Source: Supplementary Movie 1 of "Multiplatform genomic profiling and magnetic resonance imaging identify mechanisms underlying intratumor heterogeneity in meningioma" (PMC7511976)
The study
The authors profile spatially distinct samples from human meningiomas, derive cell lines from some of them, and grow these cells in 3D co-culture with human cerebral organoids to study how the tumor cells behave in a brain-like environment.

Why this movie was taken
It is part of the basic description of the co-culture model. Untreated M10G cells, from a WHO grade I meningioma, carry the red fluorescent protein tdTomato (red). The organoid is made of human pluripotent stem cell-derived astrocytes carrying mGFP (green). About 2000 meningioma cells were added to an organoid seeded from 7000 astroglial cells. Live spinning-disc confocal imaging, 10x objective, one field with both colours merged. The methods give one image every 5 min for 36 h from the start of co-culture, which fits the 433 frames. No clock or scale bar is visible in the frames supplied; whether frames are single planes or projections is not stated.

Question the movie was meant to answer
How do the meningioma cells arrange themselves over time, and where are they relative to the organoid?

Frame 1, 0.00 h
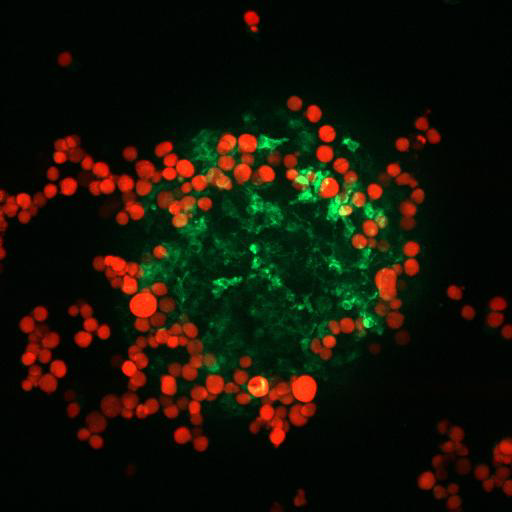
The two populations have just met and have not yet organised: M10G meningioma cells lie around and against a preformed ball of astrocytes as separate, rounded cells. Meningiomas are thought to arise from arachnoid cap cells of the brain's coverings, which bind strongly to one another through cadherins and desmosomes, and grade I tumors typically press on brain rather than infiltrate it. The movie asks whether these cells prefer each other, the astroglial surface or its interior.

The astrocytes are already a cohesive tissue, with mGFP outlining a mesh of cell bodies and fine processes; its patchiness probably reflects uneven expression and depth. The tdTomato-filled tumor cells are smooth spheres without visible protrusions, as expected of cells recently detached and seeded in suspension. They sit in loose strings and clumps, concentrated around the organoid's rim, while others remain well away from it. These contacts look like settling rather than firm adhesion, since neighbours keep their round outlines. A few much larger cells may be polyploid, multinucleate or swollen.

Where tdTomato and mGFP overlap near the rim, tumor cells could simply lie above or below astrocytes, so this is not evidence of invasion. The central astroglial area is nearly free of tumor cells.

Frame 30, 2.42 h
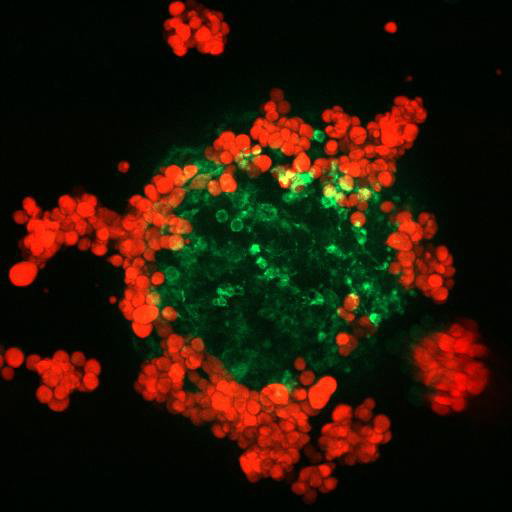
The meningioma cells are now sticking to one another as well as to the organoid. Within about the first hour loose strings draw together into clumps, and by 2.4 h these form thick, nearly continuous banks around much of the astroglial rim. Islands that never touched astrocytes compact too, so tumor-tumor adhesion alone is sufficient. Neighbours now press together with flattened faces and clumps move as units, so the loose contacts of the first note have become real adhesions. Rebuilt cadherin contacts, tightened by cortical actomyosin, are the probable cause.

The side arm stays anchored to the rim while its far end is drawn inward, consistent with contraction along a chain of adherent cells. Clusters also approach from outside the field, however, and gravity or a curved well could help bring them in.

Most tumor cells remain rounded, and the astroglial centre stays nearly free of them: this is assembly at the surface, with no clear invasion. Rounded mGFP outlines now more evident inside may be astrocytes rounding up, or a focus shift.

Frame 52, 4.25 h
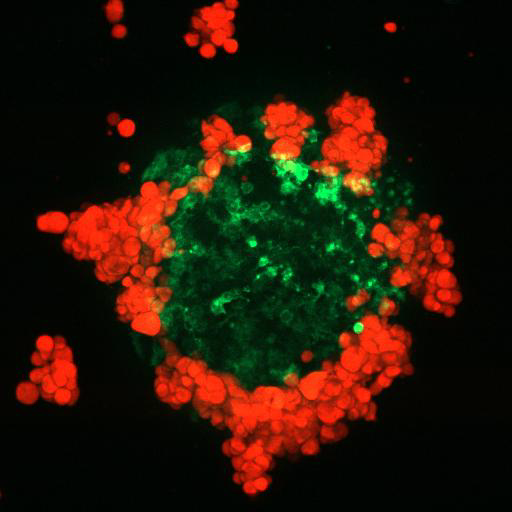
Cohesion among the meningioma cells is now reshaping the coat around the organoid, joining some banks and breaking others apart. The large free cluster reaches the rim within about 20 minutes, too fast for crawling, so drift or settling probably delivered it. By about 3 h it touches the neighbouring bank, and the two then consolidate more slowly into one crescent. A second cluster joins the opposite flank of this gap and is drawn in, while the side arm shortens into a dense wedge.

Elsewhere the same pull opens gaps: the upper bank separates into compact mounds, each still anchored to astrocytes, and tumor cells bridging between mounds look stretched, as if under tension. Tumor cells therefore seem to hold each other more strongly than they spread over astroglia, probably through cadherin adhesion and actomyosin contraction.

The astroglial centre stays nearly free of tumor cells. Its rounded mGFP outlines are less evident again, favouring a focus shift over progressive astrocyte rounding.

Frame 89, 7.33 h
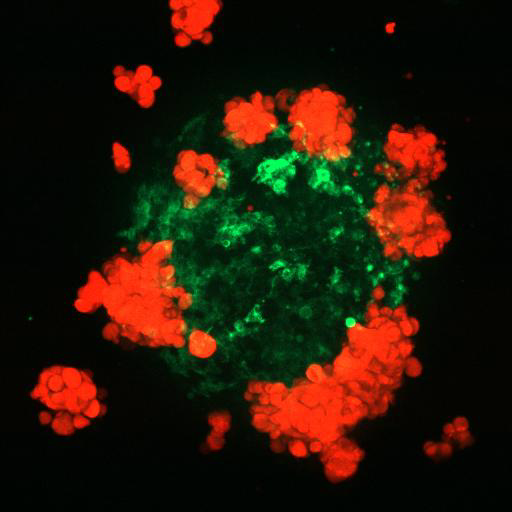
The meningioma coat is now coming apart into separate compact islands, because its cells keep pulling toward one another and withdrawing from the astroglial surface between them. The thin chain bridging the left wedge and lower bank parts by about 5.3 h, and the stretched links to the neighbouring upper mound go soon after. Each broken end then draws in: the lower bank shortens and the upper mounds round up. Cell boundaries blur as well, partly from tight packing and partly because tdTomato is now bright enough to saturate. This resembles dewetting, where cohesion exceeds adhesion to the substrate, probably through cadherin contacts and actomyosin tension.

Astrocyte landmarks and tumor islands also turn together, by roughly 15 degrees, so part of the islands' displacement is whole-organoid rotation rather than crawling, and they must be firmly anchored. New clusters from outside join the wedge's tip and the right-hand mound.

One very large tumor cell separates from the wedge but stays over the astrocytes, suggesting cohesion varies between cells. The re-exposed rim carries fine mGFP processes, and the centre remains nearly free of tumor cells.

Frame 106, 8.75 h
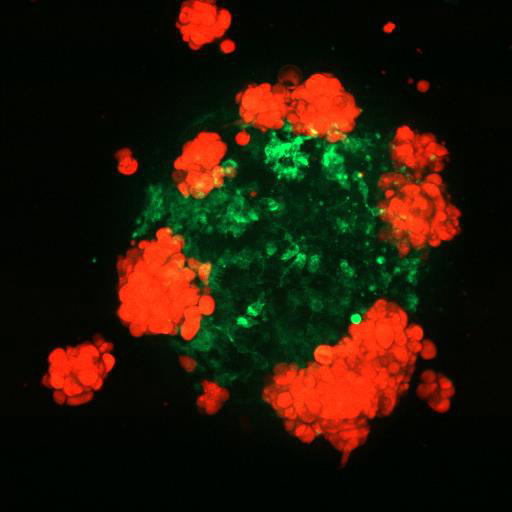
The meningioma islands are rounding up and beginning to merge, so cohesion is now coarsening the coat as well as breaking it apart. A small free cluster reaches the upper-left mound within about 30 minutes, first sits on it as an elongated stack, then relaxes into one compact oval. The left wedge takes in its outer arm; its pointed apical cell, apparently anchored to astrocytes until 8.0 h, lets go and rounds by 8.25 h. Such liquid-like relaxation probably reflects tension along the outer surface and neighbour exchange through dynamic cadherin contacts. The two upper mounds also draw into contact.

The very large cell rejoins the wedge by 8.5 h, so its separation was temporary and weak evidence for lower cohesion. By 8.75 h smaller lobes occupy its place; division is possible, but so is rearrangement with neighbours.

The lower crescent extends a thin outward process, either a protrusion or a retraction fibre. The astroglial centre still shows almost no tumor cells.

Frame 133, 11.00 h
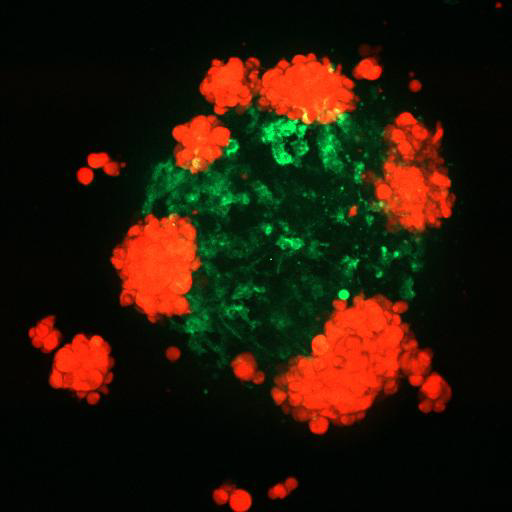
The meningioma islands are fusing into fewer, rounder aggregates, which strengthens the view that they behave like a cohesive, viscous tissue. The two upper mounds broaden their contact by 9.5 h, then the smaller lobe is absorbed, leaving one oval by about 10.7 h. Arrival is quick, but fusion takes about two hours, probably because cells must exchange cadherin contacts and neighbours while surface tension rounds the whole. The left wedge draws in its protruding cells early and becomes a compact ovoid. The crescent's thin process is gone by 9.17 h, so it was transient rather than lasting outgrowth.

A free cluster now abuts the fused mound, others form a chain onto the crescent's flank, and two distant clusters meet without astroglial contact.

Streaks of overlapping tdTomato and mGFP at the fused mound's base suggest astrocyte processes gripping or underlying it, though depth overlap could look similar. Apart from a small tumor cell or fragment near the right mound, the astroglial centre remains clear.

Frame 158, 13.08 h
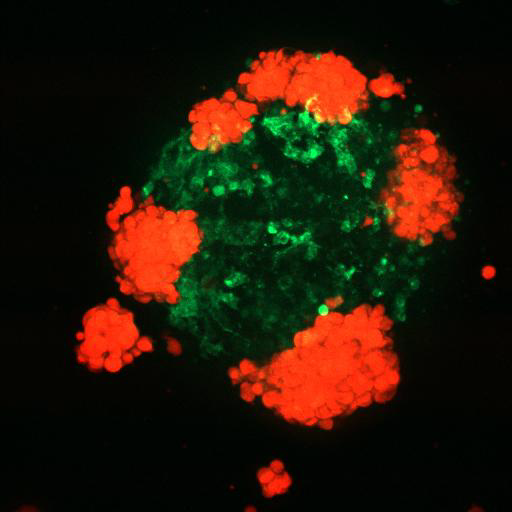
The meningioma islands continue to coarsen by collecting and absorbing loose cells, and fusion proceeds even with no astrocytes present. The two distant free clusters join by about 11.3 h, stretch into an elongated doublet, then relax into one compact aggregate by 12.75 h. Tumor-tumor adhesion and aggregate surface tension, probably from cadherins and cortical actomyosin, can therefore account for this rounding. The aggregate then advances several cell diameters toward the wedge within 20 minutes, more like passive drift than migration, and a narrow gap remains.

The crescent absorbs its flank chain by about 12.4 h and then captures a small cluster at its opposite tip. Three or four floating cells attach loosely to the wedge. The cluster docked on the fused upper mound broadens its contact, with their boundary still visible, and the left-hand upper mound closes on that pair. Whole-organoid rotation carries the islands along, but its sense has reversed: after turning about 30 degrees one way by 9 h, the organoid now turns slowly back. A reversing turn is hard to explain by one steady flow, so changing tumor load or cell traction becomes more likely.

One elongated tumor cell or fragment lies over astrocytes beside the crescent, possibly left behind as its edge retracted. The central astroglia remain almost tumor-free, with no clear invasion.

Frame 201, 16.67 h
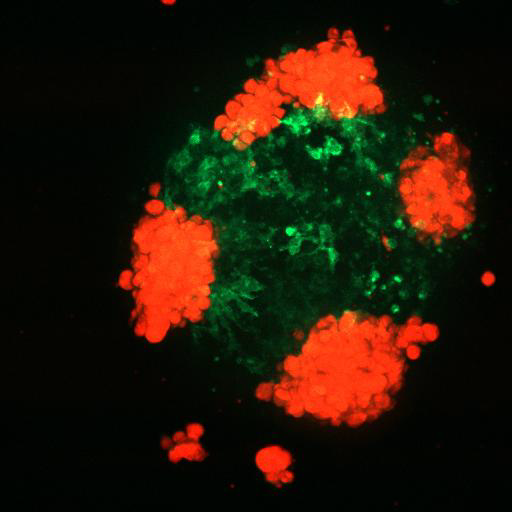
The left wedge has swallowed the free meningioma aggregate, showing that clusters rounded up without astrocytes still fuse readily with anchored islands. The two touch by 13.67 h, share a broad neck by 14.83 h, and by about 16 h form one oblong mass with the notch largely gone. This matches the roughly two-hour fusion seen earlier, as expected if cadherin contacts zip up quickly and cell rearrangement under surface tension is slower. A small cluster then docks at the wedge's tip and is partly absorbed by 16.67 h.

The upper fused mound takes in clusters at its top and flank, and its left neighbour presses closer without fully merging. The crescent rounds and gains another cluster; the elongated cell beside it is no longer separate from 14.25 h, so it probably rejoined.

Beside the wedge, astrocyte processes now fan out from the contact. The island may be pulling on them, or the astrocytes may be reaching toward it; a focus change could also reveal them. The central astroglia remain almost tumor-free.

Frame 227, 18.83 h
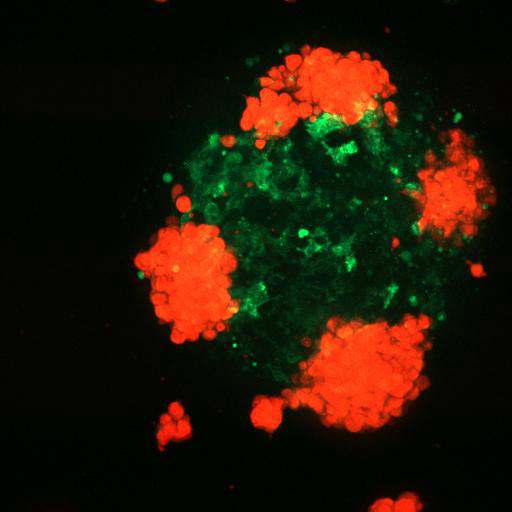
The meningioma islands continue to gather cells into compact aggregates, while astrocytes at the left wedge reorganise around their contact with it. Their fan of mGFP processes shortens within about an hour and becomes a bright, compact patch tethered to the wedge, with tdTomato overlap at the junction by 18.08 h. This gradual gathering fits traction at an adhesive contact or active astrocyte retraction better than outward reaching, though a focus change remains possible.

The wedge shortens and rounds, and the left-hand upper mound draws toward its neighbour; each leaves one or two tumor cells behind on the rim, so some cells are lost as edges withdraw. The crescent absorbs its flank cluster by about 17.4 h. Around 18.1–18.5 h a free aggregate drifts quickly to its opposite tip, and by 18.83 h a narrow bridge of cells joins them, probably the start of another slow fusion.

The right-hand mound instead becomes ragged, perhaps from local spreading, weaker cohesion or a change of depth. The central astroglia remain almost tumor-free.

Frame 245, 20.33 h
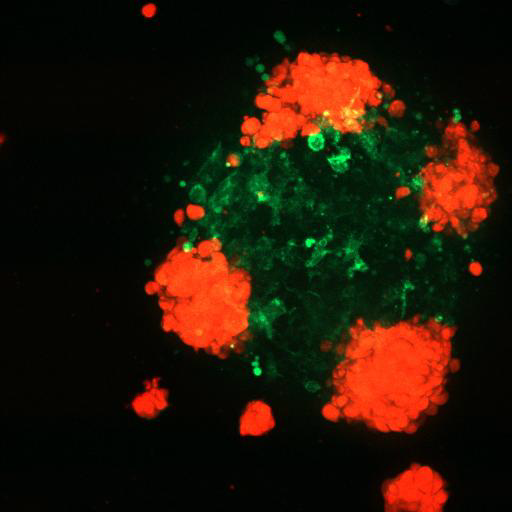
The crescent has lost its bridge to the free aggregate, so the contact I read as the start of a slow fusion did not hold. By 19.08 h a gap has opened; the crescent then turns away with the rotating organoid while the aggregate stays almost in place, and most of its pointed tail draws in. Probably the few bridging cells had not built enough adhesion to resist that pull, although chance overlap in depth could also have mimicked a bridge.

Anchored contacts last better: the wedge and its astrocyte patch travel together, and tumor cells left on the rim remain there. Above, the left neighbour packs further into the fused mound, making a more continuous mass.

The astroglial tissue itself is starting to loosen. At the fused mound's base the mGFP sheet gives way to compact, rounded outlines, the bright mesh thins across the organoid, and several round mGFP bodies lie detached just outside the rim, above the upper mass and below the wedge. They are probably shed astrocytes or fragments. Another overlaps the wedge from 19.33 h and reaches its edge by 19.83 h, suggesting it rides on the surface. The central astroglia remain almost tumor-free.

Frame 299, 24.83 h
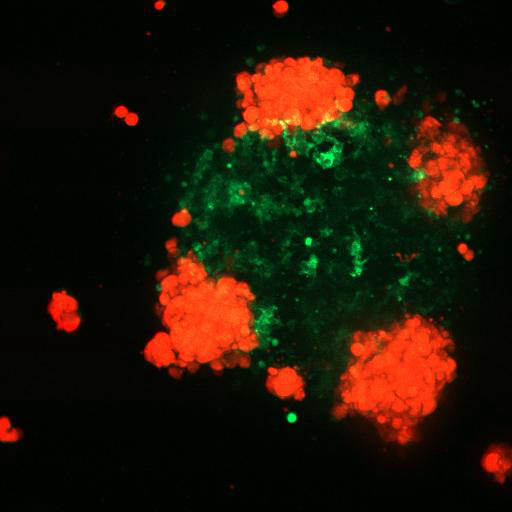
The meningioma islands continue to coarsen, and this time a large free aggregate does fuse with the crescent. It reaches the outer edge by 21.08 h and forms a neck by 21.83 h. It then sinks in slowly, and a blunt tip still remains three hours later. This is slower than earlier fusions, as the liquid-drop model predicts for bigger aggregates (time constant proportional to radius), although real spheroids do not always follow it (PMC7387529). A smaller cluster docks on the wedge by about 24 h but keeps its notch, while another stays free between wedge and crescent.

The upper mass takes in its left lobe and becomes one compact oval, with tdTomato–mGFP overlap confined to a band along its astroglial base, probably its adhesive footing. The wedge keeps its astrocyte patch but becomes lobed toward the left-behind rim cells, and the right mound shows more separate, rounded cells, so compaction is uneven.

The astroglia keep losing their bright mesh, and more small mGFP bodies collect outside the rim, so astrocytes are probably shedding or breaking up. Over the right-hand astroglia, a small tdTomato body becomes a thin, branched streak, perhaps a spreading tumor cell or a fragment. The centre otherwise remains almost tumor-free.

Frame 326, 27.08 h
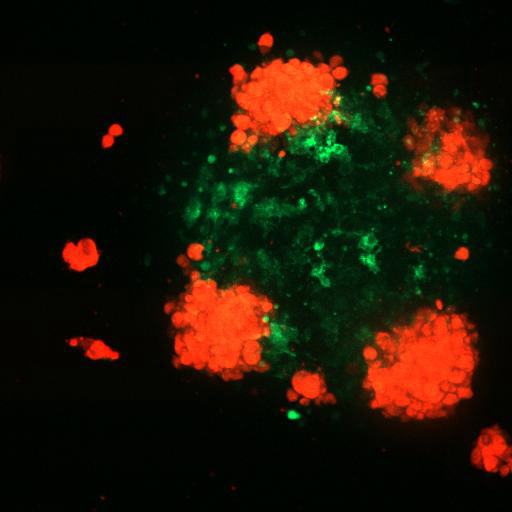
The meningioma islands are still absorbing clusters already attached to them, but new arrivals are not joining. The wedge's docked cluster keeps its notch until about 25.6 h, then loses it by 26 h. That fits cadherin contacts forming first and surface tension closing the junction later, although a turn of the island could exaggerate the last step. The crescent draws in its blunt tip over a similar time, completing that fusion. The rim cells left behind earlier move closer to the wedge than shared rotation would explain, so their separation may not be permanent.

A small cluster drifts near the wedge by 25.58 h and stays free, switching between compact and drawn-out shapes, probably from tumbling and weak cohesion among few cells.

Beneath the upper mass, astrocytes outlining a dark gap become a denser mGFP clump, perhaps contracting around this footing or shifting in depth. The thin tdTomato streak persists without lengthening, so it gives no sign of invasion, and the centre remains almost tumor-free.

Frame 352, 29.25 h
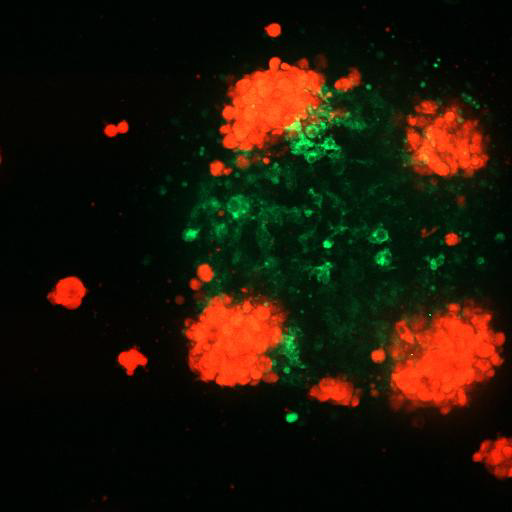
The free meningioma clusters are rounding by themselves, while the anchored islands shed a few edge cells and take in nothing new. A notched cluster becomes a single ovoid by about 27.8 h, and the drawn-out cluster near the wedge compacts by 28.2 h, staying irregular. Its lasting shortening suggests real consolidation rather than only the tumbling I proposed.

The whole assembly keeps rotating, and it leaves a small pair beside the upper mass and one cell beside the crescent, probably because contacts there were too few to hold. The small cluster between wedge and crescent travels with them, so it is probably loosely attached rather than free; the bright mGFP body just outside it barely moves. The wedge's rim cells remain separate.

Several astrocytes now stand out as single cells with ring-like mGFP outlines, even in the clump beneath the upper mass. The bright mesh covers less than half the share of the astroglia that it did at 8 h, and detached mGFP bodies outside the rim have more than doubled since 18 h. Tumor-cell edges stay nearly as sharp as at 8 h, so focus alone does not explain this. Astrocytes are probably rounding up and detaching, and some may be dying, though no death marker is present. The thin tdTomato streak does not advance, and the centre remains almost tumor-free.

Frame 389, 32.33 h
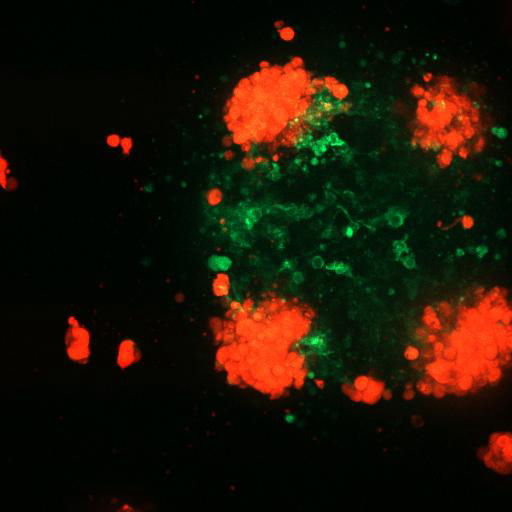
The meningioma cells on the rim are still gathering into small groups, but touching or coming close does not always lead to fusion. The wedge's two rim cells meet by about 30.3 h, press together as a short rod by 31.8 h, then compact beside the wedge without clearly joining it. A lobed mGFP body, probably a few astrocytes, closes on them faster than the shared rotation explains, so it seems only loosely anchored. A small clump beside the upper mass links to its flank by about 31 h, probably re-forming cadherin contacts.

The two free clusters drift close by 31.3 h yet remain separate, as expected if adhesion needs direct contact and nothing pulls them together at a distance.

The thin tdTomato streak now appears joined to a round tumor cell by a curved thread. The two began as separate bodies several cell diameters apart, and the round cell came in from outside the rim, so the thread is more likely a new contact or process between them than a fibre the round cell left behind. It lies over astrocytes, but depth is unresolved. Detached mGFP bodies keep increasing around the rim. The crescent now reaches the edge of the field, so losses or gains on its far side would be missed. The centre remains almost tumor-free.

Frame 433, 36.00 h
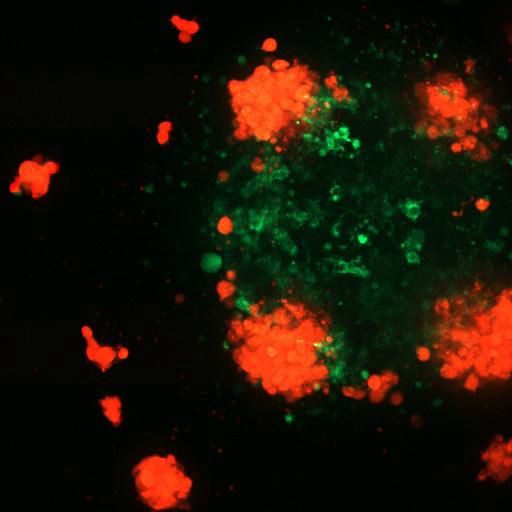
By 36 h the meningioma cells remain mostly in cohesive islands at the astroglial periphery, and the centre is still nearly free of them. The movie therefore gives no clear sign of invasion over this period, though depth is unresolved and part of the crescent has left the field.

Small groups hold together less well than the islands. The two free clusters touch at about 34.3 h and again near 34.9 h, but part each time within about 20 minutes. The cluster between wedge and crescent loosens into several cells, and one free cluster becomes stalked and lobed by 36 h. This weakens my reading at 29.25 h of lasting consolidation; few cells probably generate too little cohesion to stay joined or round. The right-hand mound also shrinks in the imaged depth and shows separate cells. Two larger aggregates drift in from outside by about 34 h and remain unattached, so supply of free clusters continues.

The astroglia now look like scattered rounded cells and fragments more than a mesh, ringed by detached mGFP bodies. Near the wedge, the lobed mGFP body becomes a smooth sphere by about 34.2 h while its area shrinks and it dims, so it is rounding up rather than swelling. It stays nearly still while the wedge moves past it, supporting weak anchorage. Rotation has almost stopped. The tumor cell's curved thread moves along with its cell and does not lengthen.

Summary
M10G meningioma cells behave like a cohesive, viscous tissue: they hold one another more strongly than they spread over astrocytes. At 0 h they are mostly separate spheres around a preformed astroglial ball. By 2.4 h they form banks along its rim, and between about 4 and 7 h these break into compact islands as stretched bridges part. The islands then coarsen. Free clusters usually arrive quickly, probably by drift, then fuse over about two to four hours (upper mounds by 10.7 h, wedge by 16 h, crescent by about 26 h). Cadherin adhesion and actomyosin tension are the probable cause, though neither is labelled; most grade I meningiomas are E-cadherin positive (38 of 41, PMC2888586). Not every contact lasts: a bridge to the crescent fails by 19.1 h, and two free clusters touch and part around 34–35 h. From about 25 h, four main islands persist, anchored to astroglia and carried by organoid rotation and drift, and each shrinks in projected area. Meanwhile the astroglia deteriorate: from about 14–16 h the bright mGFP mesh thins, and by 36 h it covers about a third of its 8 h share, with detached mGFP bodies around the rim.

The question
The meningioma cells go from scattered cells (0 h), to a nearly continuous rim coat (2.4 h), to separate mounds (7.3–8.75 h), and finally to four large islands at the organoid's periphery (27.08 and 36 h, one partly outside the field by then), with smaller clusters outside. The central astroglia stay nearly free of them throughout, and I saw no clear invasion. The movie answers arrangement over time clearly, and position relative to the organoid only partly. Depth is unresolved, so overlap at island bases (8.75, 16.67 h) could be contact, stacking or shallow entry, and tumor cells outside the imaged depth would be missed. It shows one field, without a tumor-only or organoid-only control.

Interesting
Coarsening stalls. From about 25 to 36 h the distances between island centres that can be followed in full change by less than a tenth while the islands shrink by about a fifth, although free aggregates fuse readily. Astroglial anchorage may pin them beyond each other's reach. In the companion movie of grade III M13C cells, islands on a similar organoid do merge into one mass, so anchorage is not always enough. I am moderately confident. Compare tumor-only aggregates, with cadherin blockade or blebbistatin, and measure fusion time against aggregate size.

Astrocytes change in two ways. Beside the wedge, mGFP processes fan out at 16.67 h and gather into a patch by 18.83 h that moves with it, so the island may pull on them or they may retract. More widely, the mesh breaks into rounded cells and fragments. Bleaching or focus alone fits poorly, because mGFP holds steady for the first 14 h, detached bodies increase about fourfold by 36 h and tumor-cell edges stay fairly sharp. The breakup is fairly certain; its cause is unknown. It also occurs with M13C cells, and contact, culture stress or light could each cause it. Image organoids without tumor cells, add a death reporter, and laser-cut the wedge junction.

Islands and astroglial landmarks rotate together: about 30 degrees by 9 h, roughly 10 back by 15 h, then about 25 forward again until about 33 h. Uneven tumor load, changing flow or active cell traction could turn the organoid; the reversal argues against one steady flow. The motion is fairly certain; its cause is unknown. Test with tracer beads, tumor-free organoids and actomyosin inhibition.

